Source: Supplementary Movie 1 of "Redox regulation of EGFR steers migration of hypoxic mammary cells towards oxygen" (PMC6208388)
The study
The authors spot a small drop of human mammary epithelial cells (MCF10A, immortalised, non-transformed) in a culture well, let them attach as a cluster, then lay a glass coverslip over them so that they are confined in a thin layer of medium. They ask whether and how cells respond to oxygen.

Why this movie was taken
It is part of the basic description of the confinement assay. The coverslip is pre-coated with an oxygen sensor and read from under the 12-well plate by a VisiSens camera. The sensor is opaque, so cells are not visible; the image is a single-panel map of oxygen close to them. Pseudocolours give % air saturation (key at lower right): white above 105, yellow 87-105, olive 69-87, orange 51-69, red 33-51, purple 15-33, blue -3 to 15, black below. Calibration used ambient air and an oxygen-free solution. Images were taken every 5 min for about 1 h; the printed clock runs from 2 to 57 min. Scale bar 2 mm.

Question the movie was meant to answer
What is the oxygen level in and around the area of the confined cells, and does it change over time or differ from place to place?

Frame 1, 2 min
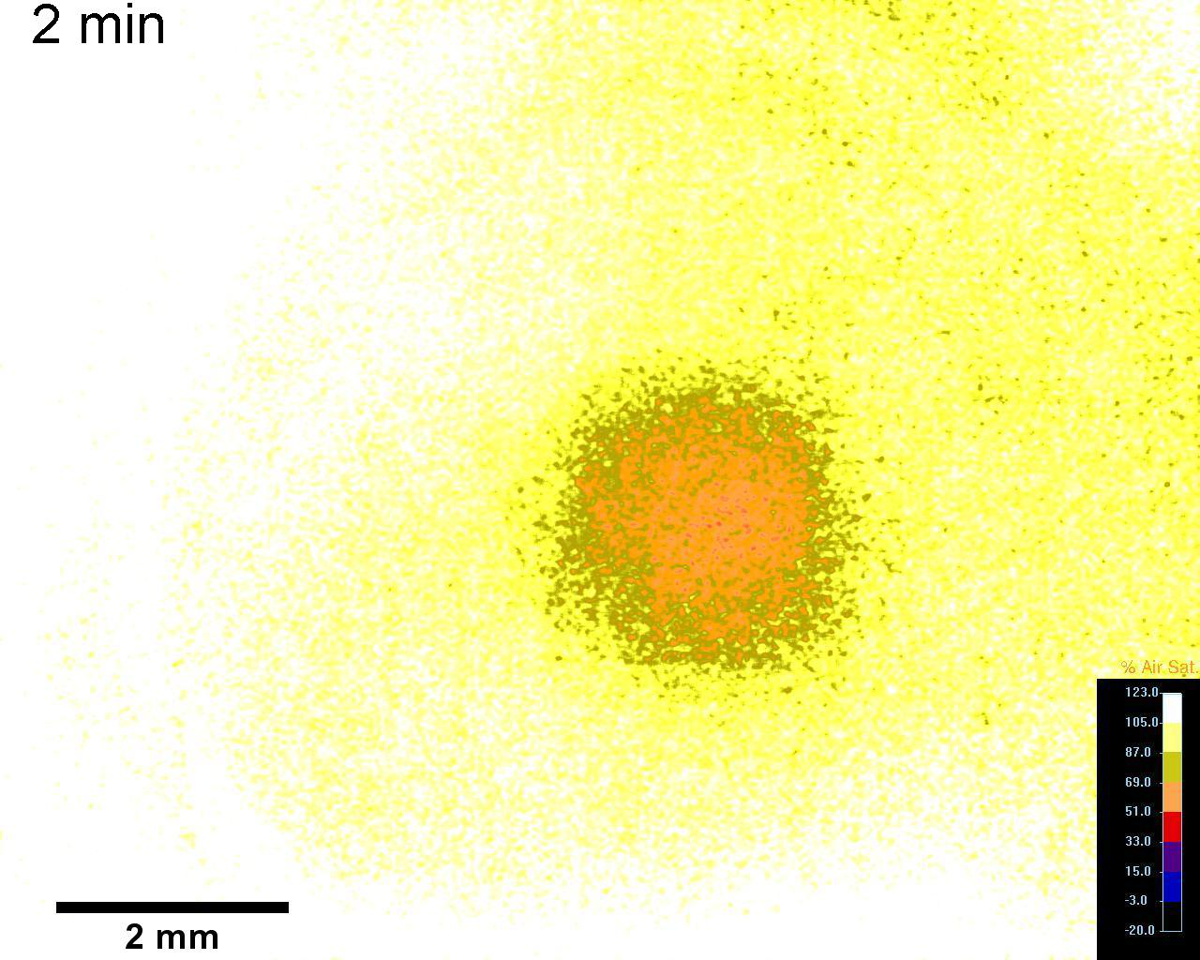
The confined MCF10A cluster is already drawing down the oxygen around it. These epithelial cells attach to the well floor and respire, with mitochondrial cytochrome c oxidase reducing oxygen to water. In an open well, oxygen from the air dissolves and diffuses down through the medium to replace what they use. The coverslip blocks that vertical route, so the thin layer of medium holds only a small store, and resupply must come mainly sideways from its edges. Diffusion over millimetres takes minutes or longer, so consumption can outrun supply. The movie tests how far oxygen falls, and whether a gradient forms that cells could sense.

At 2 min, the sensor reports mostly 51-69% air saturation over a mottled patch roughly 1.7 mm wide, with a few points near its centre that may reach 33-51%. A rim at 69-87% extends the deficit to about 2.5 mm and grades into surroundings near 87-105%. The cells are hidden, but MCF10A spots in this kind of assay have a mean radius of about 1.3 mm (PMC9667613). The cluster therefore probably fills most of the depleted area, rim included. The centre is probably lowest because neighbours there compete for oxygen, while edge cells border fresh medium. The cells are therefore mildly deprived, not anoxic. Readings above 105% far away probably reflect calibration offset, so the milder unevenness outside the patch is weak evidence about the cells.

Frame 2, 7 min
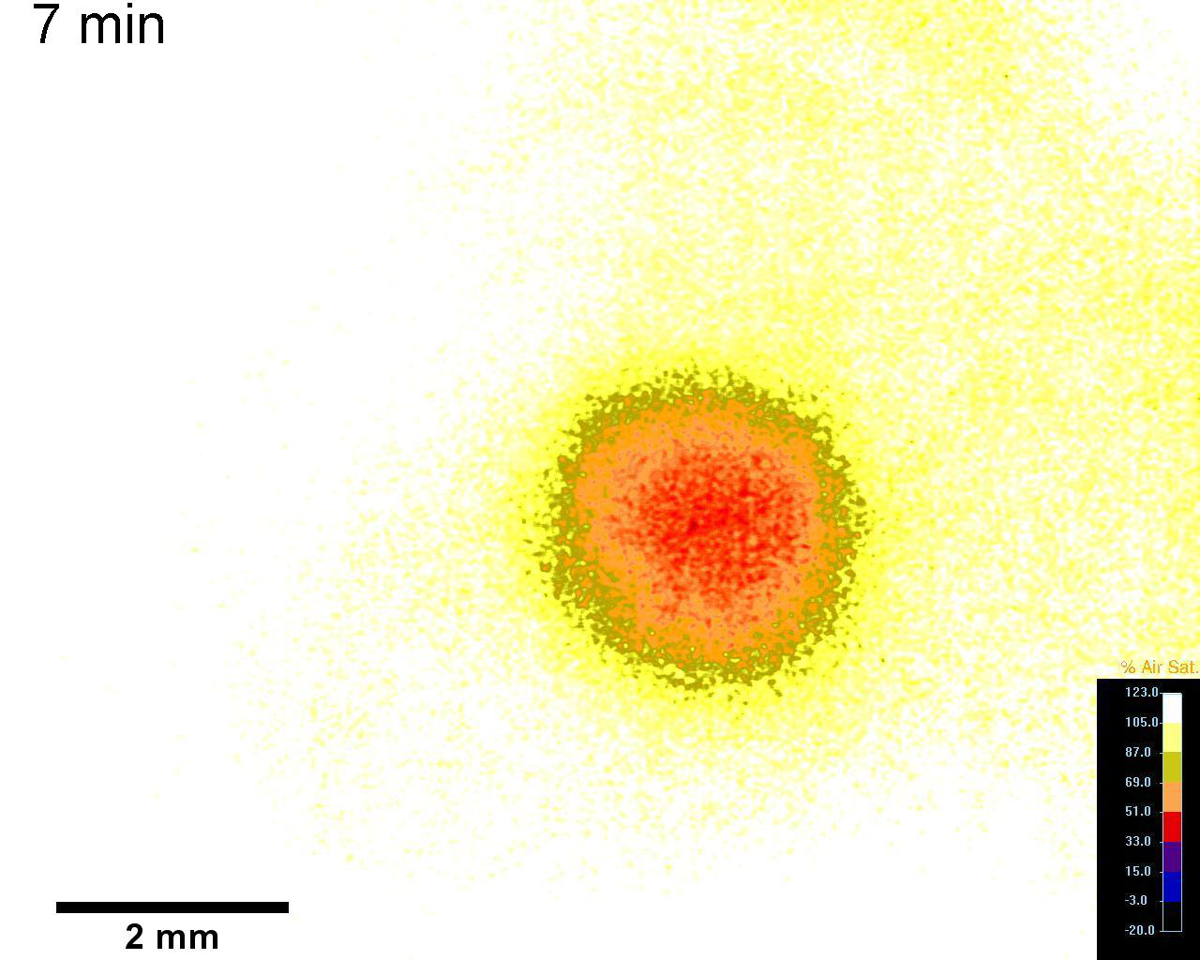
The cells are still consuming oxygen faster than it reaches them, so the deficit has deepened at the centre. In five minutes a mottled core about 1.2 mm wide has fallen to 33-51% air saturation, and the area below 69% has widened from about 1.7 to 2.2 mm, leaving a thinner 69-87% rim. The outer edge has moved out by less than 0.1 mm per side, so the gradient into the cluster has steepened. This fits respiring cells confined to a fixed patch: the steeper gradient drives more oxygen inward at the edge, while central cells lie behind oxygen-consuming neighbours.

The surroundings now read higher, more of them above 105%. Sensor or temperature settling probably explains that, and it could mask some outward spread. It cannot explain the core's fall, which runs the opposite way.

Respiration itself is probably not yet limited, because cytochrome c oxidase in other cells stays near-saturated with oxygen until far lower levels. Continued consumption should therefore lower the centre further unless inward diffusion catches up.

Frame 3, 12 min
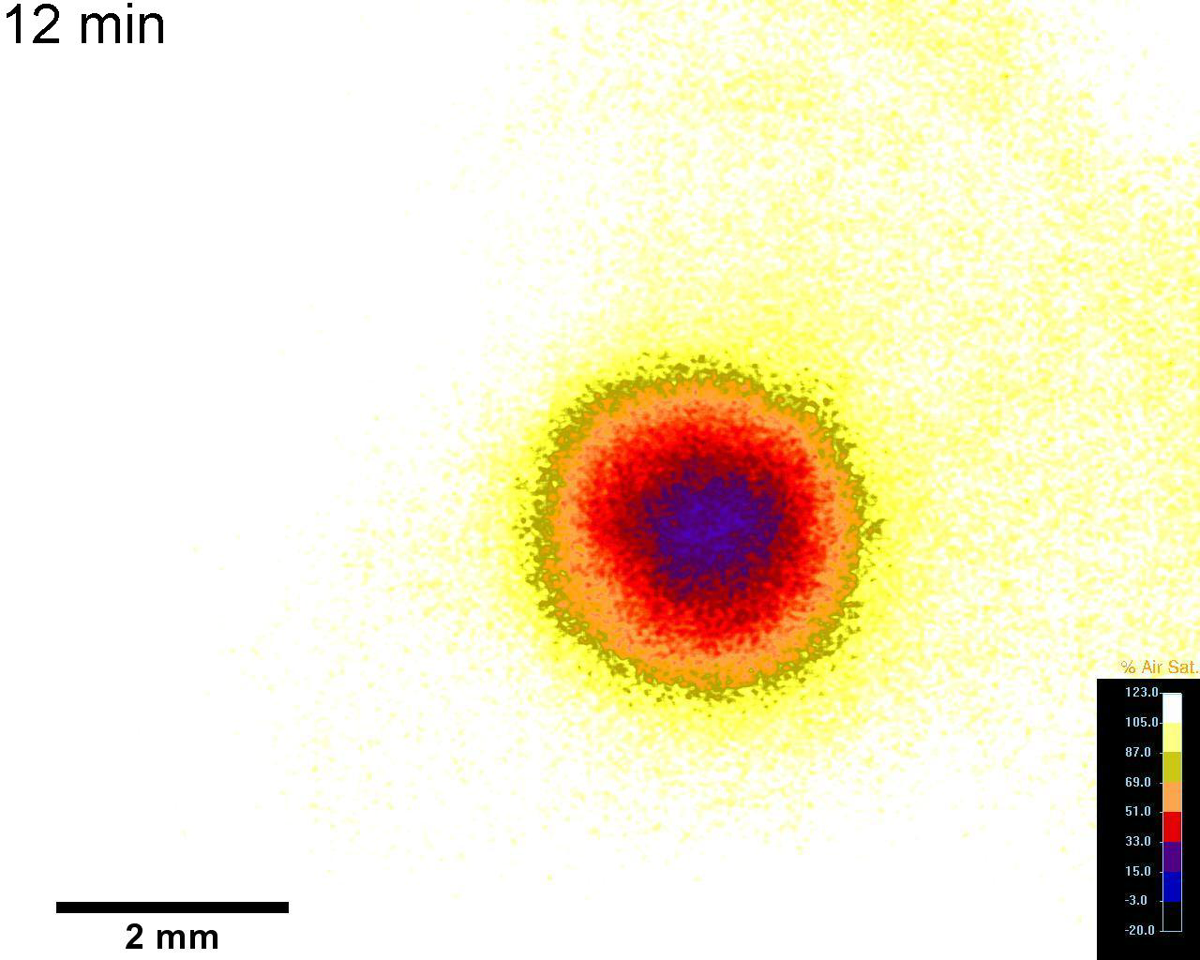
The MCF10A cluster is still respiring faster than sideways diffusion can resupply it, and its centre has now entered much lower oxygen. A core about 1.2 mm wide reads mostly 15-33% air saturation, where 33-51% prevailed five minutes ago. That lower limit is not anoxia. The 33-51% zone has expanded outward to become a ring around this core. The centre's fall shows no sign of slowing, as expected if mitochondria remain nearly oxygen-saturated and consume at a steady rate.

The 69-87% rim has moved out only about 0.1 mm, so the deficit is deepening far more than it is spreading. Edge cells therefore probably remain better supplied, although denser packing at the centre could also contribute. Distant medium still reads slightly higher than before, so sensor settling may not be finished, but it runs opposite to the core's fall and cannot cause it.

In other cells, HIF prolyl hydroxylases lose activity progressively as oxygen falls, well before respiration is limited. Central cells could thus begin sensing the deficit, but this map cannot show it.

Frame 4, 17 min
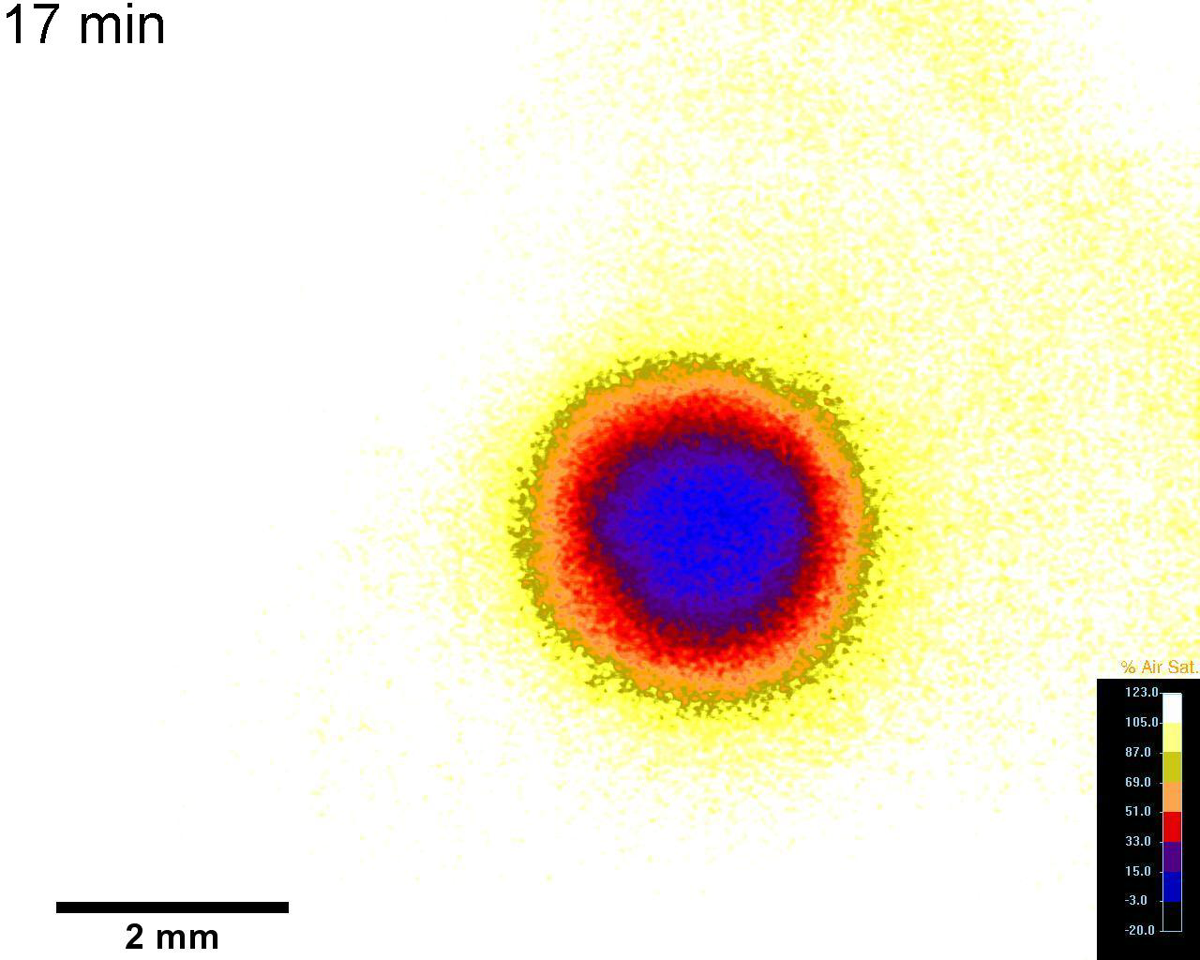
The MCF10A cluster has nearly emptied the medium at its centre of oxygen. Readings of -3 to 15% air saturation now dominate a mottled core about 1.2 mm wide, where 15-33% prevailed five minutes ago. This band includes zero, so the centre is severely hypoxic but not demonstrably anoxic. The centre has lost roughly one colour band in each interval so far, so consumption has probably not slowed much, consistent with cytochrome c oxidase's high oxygen affinity.

The region below 33% has widened from about 1.2 to nearly 2 mm, whereas the 69-87% rim has advanced less than 0.1 mm. The 33-51% ring between them has narrowed, so cells toward the edge face a steeper gradient, which drives more oxygen inward. The centre still falls, so that flux does not yet balance respiration.

Soon the central fall must slow, as the oxygen left there limits respiration. Central cells should then depend on inward diffusion, much of it probably intercepted by outer neighbours.

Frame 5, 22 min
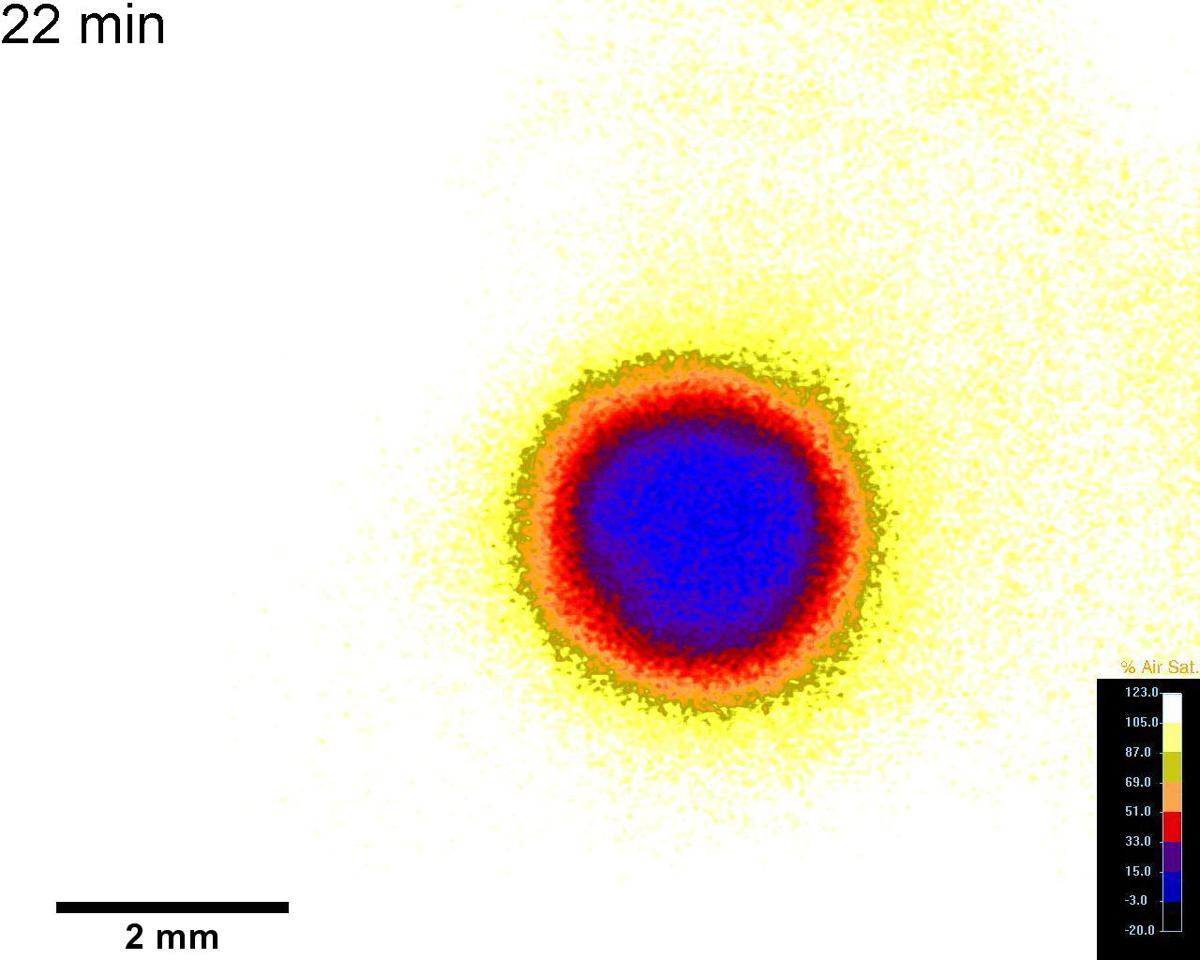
The central cells have probably nearly exhausted their local oxygen, so the main change is now outward: cells nearer the edge are being drawn into severe hypoxia. The core at -3 to 15% air saturation has become more uniform and widened from about 1.1 to roughly 1.5 mm, while the area below 33% has grown from about 1.9 to 2.2 mm. The centre has no lower band left to enter short of zero, so its fall has probably slowed as predicted. The sensor cannot show whether mitochondria there are oxygen-limited, because cytochrome c oxidase's half-saturation in other cells is well below 15% (PMC7072730).

The 69-87% rim has moved out only about 0.05 mm per side, so the gradient between rim and core has steepened again and carries more oxygen inward. Outer cells probably use most of it. With the low-oxygen area now growing more slowly, supply may be approaching demand. If respiration is limited centrally, those cells would lean more on glycolysis, which this map cannot show.

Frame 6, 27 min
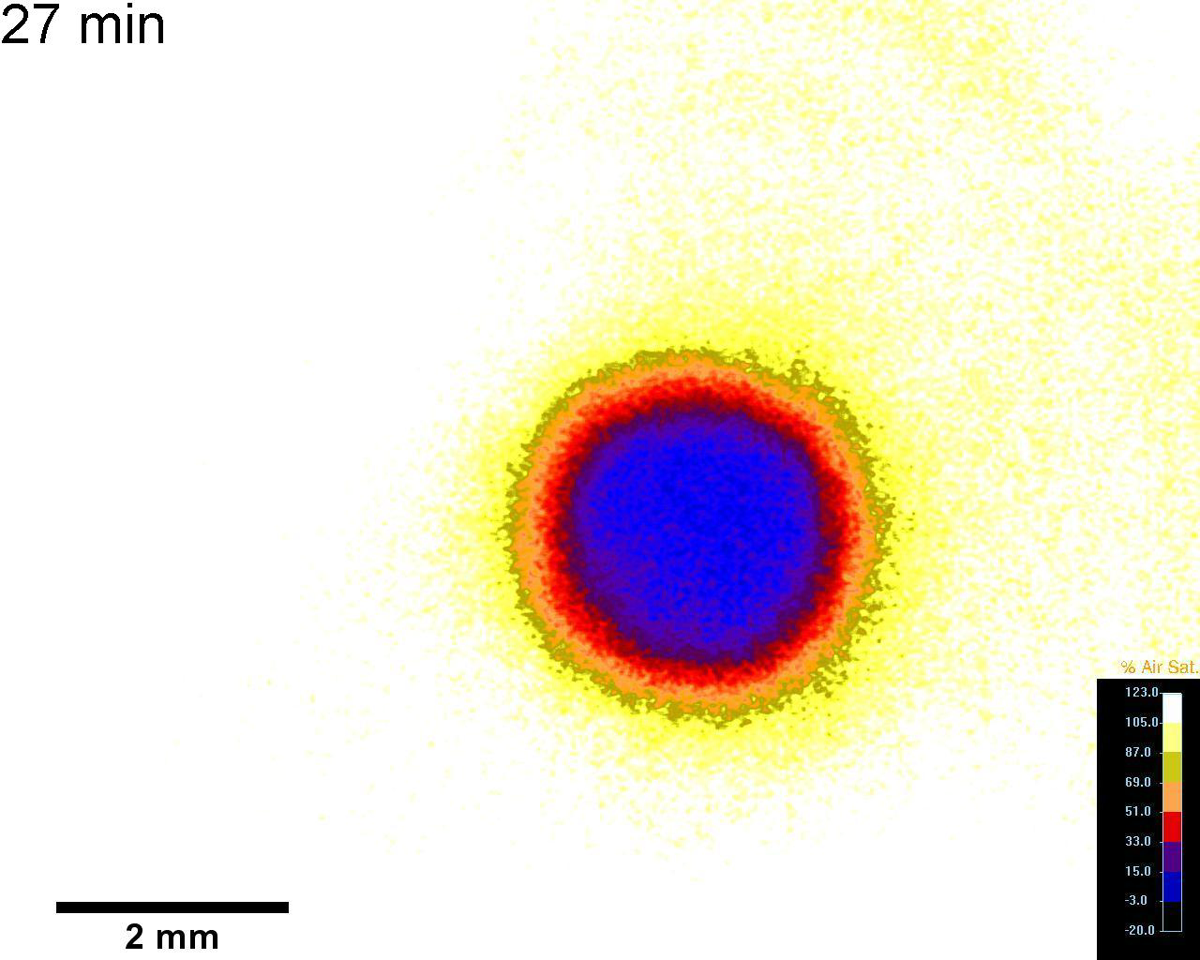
The cluster's oxygen deficit is still spreading, but more slowly, as inward supply gains on demand. The core at -3 to 15% air saturation has filled in and widened from about 1.5 to 1.7 mm, and the area below 33% from about 2.2 to 2.3 mm, on every side. The centre has not crossed below -3%, as expected with little oxygen left there to consume. The growth is at the core's margin, where cells still draw oxygen down.

The 69-87% rim has moved out by only about 0.04 mm per side. Dissolved oxygen can diffuse roughly a millimetre in five minutes, so a gradient this steep and nearly fixed must be fed continuously from outside, perhaps helped by oxygen held in the plastic or sensor layer. It need not mean that diffusion is slow.

The severely hypoxic core is still narrower than MCF10A spots in this kind of assay, which have a mean radius of about 1.3 mm (PMC9667613). Much of the ringed gradient therefore probably lies over the cluster's own outer cells, which would meet oxygen first and remain better supplied. The hidden edge keeps that uncertain.

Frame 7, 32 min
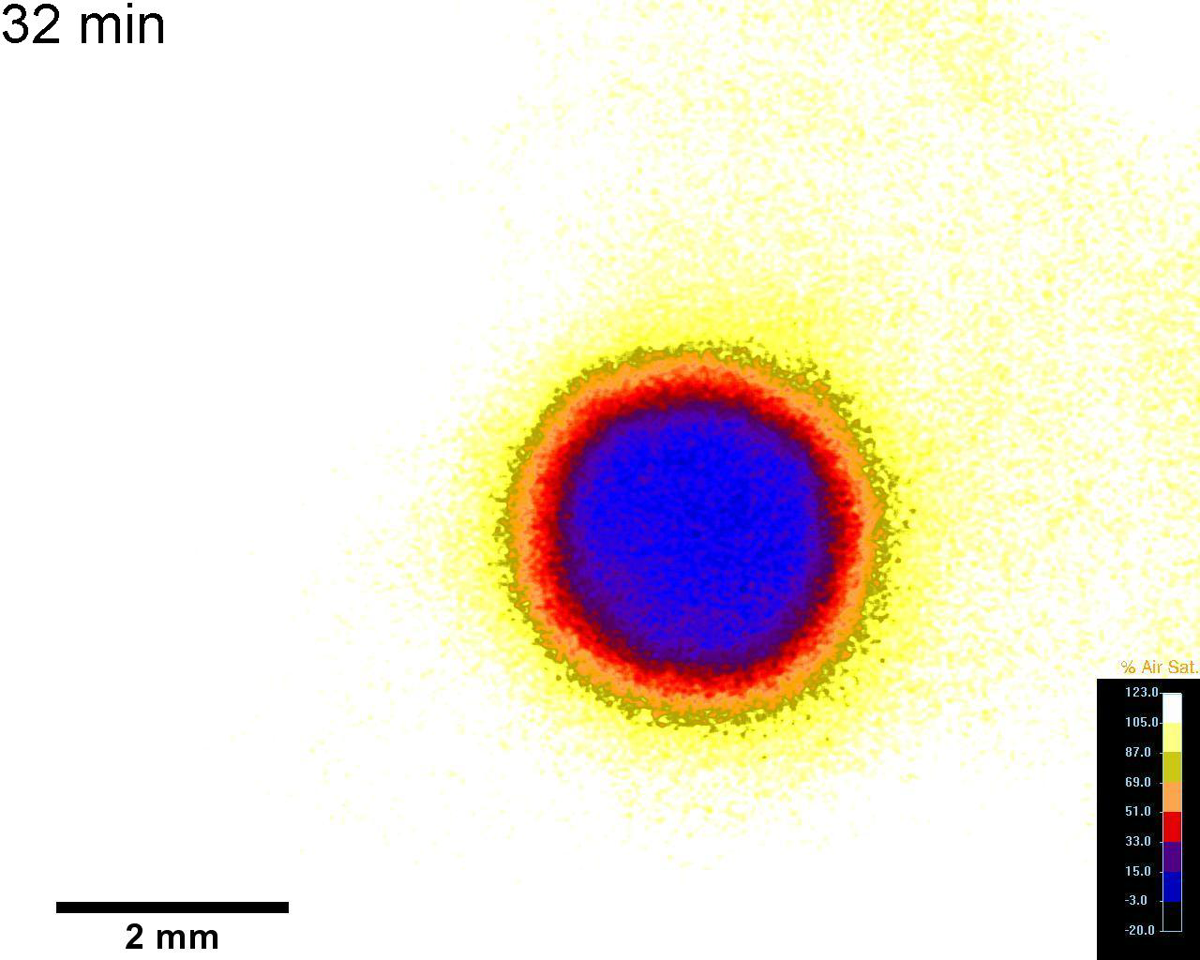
The MCF10A cluster is nearing balance between respiration and inward diffusion, but net depletion continues. The core at -3 to 15% air saturation has gained about 0.1 mm in width, mostly by filling in along its margin. The area below 33% has gained a similar amount, to about 2.4 mm, and the 69-87% rim slightly less. All have moved outward around the whole edge, more slowly than in the previous five minutes.

Slowing growth does not mean the cells have stopped respiring. If they had, oxygen from the surrounding medium should refill a patch this size within minutes, yet the steep gradient persists. Where oxygen is nearly exhausted, consumption can be no faster than delivery, so central mitochondria may be supply-limited. The map cannot separate that from cells actively lowering their demand.

The 87-105% zone just outside the rim is slightly denser, probably because medium farther out is being drawn on.

